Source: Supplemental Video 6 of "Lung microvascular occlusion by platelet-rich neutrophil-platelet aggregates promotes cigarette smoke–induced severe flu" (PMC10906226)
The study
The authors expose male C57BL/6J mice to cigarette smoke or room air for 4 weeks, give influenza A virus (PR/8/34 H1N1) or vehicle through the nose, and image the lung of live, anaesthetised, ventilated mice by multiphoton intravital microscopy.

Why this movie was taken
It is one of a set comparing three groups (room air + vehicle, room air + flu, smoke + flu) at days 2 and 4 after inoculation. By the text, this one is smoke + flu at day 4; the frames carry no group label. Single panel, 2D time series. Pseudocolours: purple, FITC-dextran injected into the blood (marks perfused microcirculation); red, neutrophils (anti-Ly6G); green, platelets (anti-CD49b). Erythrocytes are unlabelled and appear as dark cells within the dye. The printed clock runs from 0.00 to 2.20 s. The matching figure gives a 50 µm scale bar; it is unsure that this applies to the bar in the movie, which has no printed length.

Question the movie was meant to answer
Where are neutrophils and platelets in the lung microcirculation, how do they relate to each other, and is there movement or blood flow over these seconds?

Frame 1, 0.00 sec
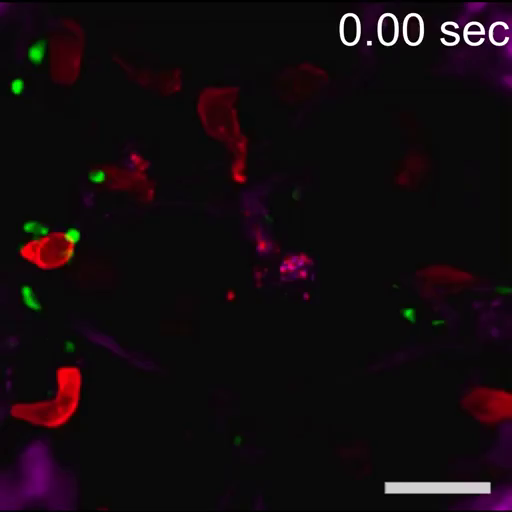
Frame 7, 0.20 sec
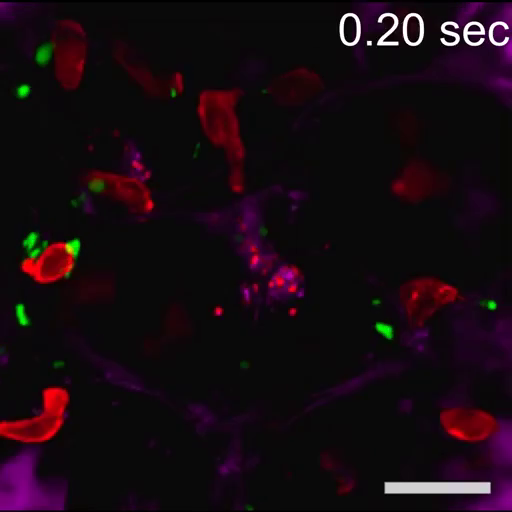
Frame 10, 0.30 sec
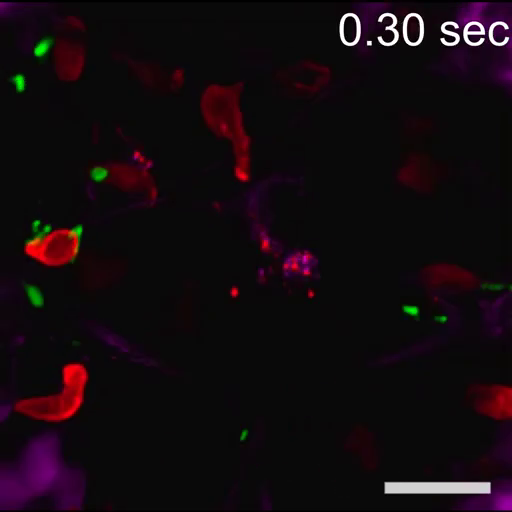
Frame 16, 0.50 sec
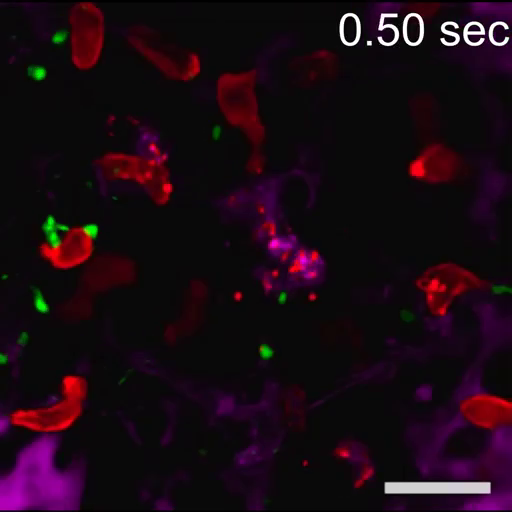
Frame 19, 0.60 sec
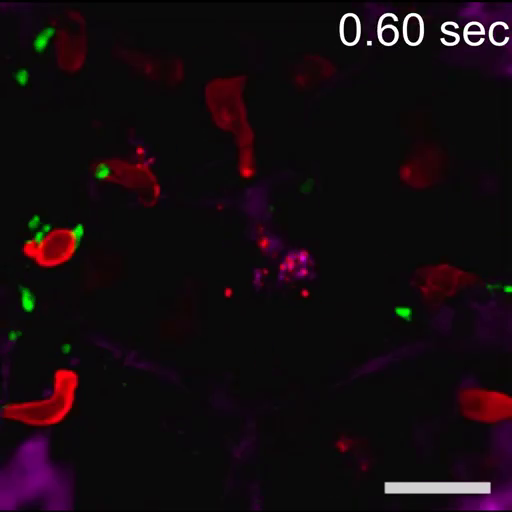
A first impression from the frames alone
Retained neutrophils and platelets sit in pockets with little visible plasma dye. Seen: the brightest neutrophil, its platelets and the elongated platelet below it remain sharp through many planes with almost no dextran outlining them, whereas dextran is visible elsewhere in the same planes. The notes discuss sparse dye for the whole field, not at these cells. Inference: platelets there would be expected to lie inside vessels, so those vessels may be excluding dye because they are plugged, or so tightly filled that no plasma layer is resolved. Dim dye hidden by display contrast, or cells outside vessels, are alternatives.

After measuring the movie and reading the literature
Lung clumps sit where dye looks faint
In one lung field, two of the five neutrophil-platelet clumps marked by the authors, and five of seven other neutrophils, have almost no visible blood dye around them, no darker than random spots in this mostly dark field, and the paper already reports dye loss near such clumps.

The question was whether neutrophils and platelets held in this lung sit in pockets lacking plasma dye, and whether the vessels there are plugged. The tests that would settle plugging (raw dye values, before-and-after, a second dye, a vessel-wall marker) cannot be run on this file. The test that could be run, specificity, came out against the claim.

Part of the observation is real. The brightest neutrophil has almost no dye around it in all 21 distinct images (1.4% of ring pixels above a low threshold), and the elongated platelet about 4%. The second half of the file replays the first. The bent neutrophil is not in a pocket: 28% of its ring is dye-positive. Counted by cell, 2 of 5 aggregates ringed by the authors have dark rings, as do 5 of 7 other neutrophils, three of those seven seen in only 2-3 images. None of the 12 is darker than chance, the lowest median percentile being 0.20. Random positions include air spaces, so this does not exclude that the bright cell's own vessel is empty.

Display matters. Over half of every image lies at or near a flat floor, and compression disturbs blue around coloured cells. Figure 2C shows this field brighter, with dim dye near the bright neutrophil and the elongated platelet. It remains much weaker than at the field edge, so some real reduction is likely.

In other movies, platelet-bearing neutrophils had dark surrounds in 0-5% of detections in Videos 4, 5, 7 and 9; Video 3 had none to test. In the main movie, pooled detections went the other way (54% with platelets, 28% without), which favours the reader's idea, but they repeat few cells and the cell count does not support it. Neutrophils without platelets in Video 4 were dark in 24%. Video 9 shows dye fading near aggregates over minutes, which favours the authors' model in that field.

The best reading is a generally dye-poor field, plausibly ischaemic as the authors propose, with residual dye pushed below the visible floor. Plugging by these particular cells, tight fit, and cells outside vessels (the authors report emigration) are all untested here.

The idea is the paper's own. It defines ischaemic areas by missing dye, associates them with aggregates, counts them (Figure 4; Supplemental Figure 5), reports none in vehicle groups (Supplemental Figure 6), and rings these cells (Figure 2C). What remains is a caution about one field: local dye around cells did not track aggregate status, and the movie understates faint dye. Interest is low.

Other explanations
1. Local plugging by these cells (the authors' general model), about 20%. For: Figure 4A and Video 9 show dye fading near aggregates over minutes; the paper calls these cells sequestered in microvessels. Against: only 2 of 5 ringed aggregates have dark rings, against 5 of 7 other neutrophils; no enrichment in Videos 4, 5, 7 or 9. Neither count refutes plugging, since dye may be lost downstream rather than at the cell, and the bright patch at the bent cell may be leaked dye. Untested here.
2. Cells in air space or tissue, about 10%. For: the paper reports emigration and aggregates in air space (Figure 5E). Against: in Figure 2C the bright cell lies at a wall or corner with faint dye. Untested: no wall or airway marker. Attached platelets do not prove a vascular position.
3. Vessel filled so tightly that no plasma sleeve is resolved, about 5% alone. For: neutrophils commonly fill lung capillaries (established knowledge). Against: it would not darken the wall beyond the cell. Untested.
4. Compression artefact alone: contributes close to cells but does not explain the weaker dye in the printed figure; counted within the best reading.

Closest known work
PMC10906226 (source, opened): same field and same idea, dye loss with aggregates, quantified by field of view. What is left as new is only the cell-by-cell count in this one movie, which goes against a special pocket. PMC8632260 (opened by keyword; dextran, perfusion, occlusion and blood flow matched only references): its abstract reports neutrophil recruitment and platelet aggregation in lung microvessels of flu-infected mice; no dye exclusion found by those words. Searches 28, 29, 30 and 31 gave no closer title; none of those papers was opened.

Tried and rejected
126 independent frames: rejected, 21 distinct images. 'Pockets' as a property of retained cells: rejected, bent cell and upper-left pair exceed most random positions. Dark rings as a rule for platelet-bearing neutrophils: not upheld, 2/5 versus 5/7 here, no enrichment in Videos 4, 5, 7, 9; the pooled detections in the main movie (54% versus 28%) pointed the other way but repeat few cells. 'Many planes' as a depth series: not accepted, the paper describes 2D time series and plane shifts are probably ventilation (inference). Global registration had high residual error, so cells were found anew in each image.

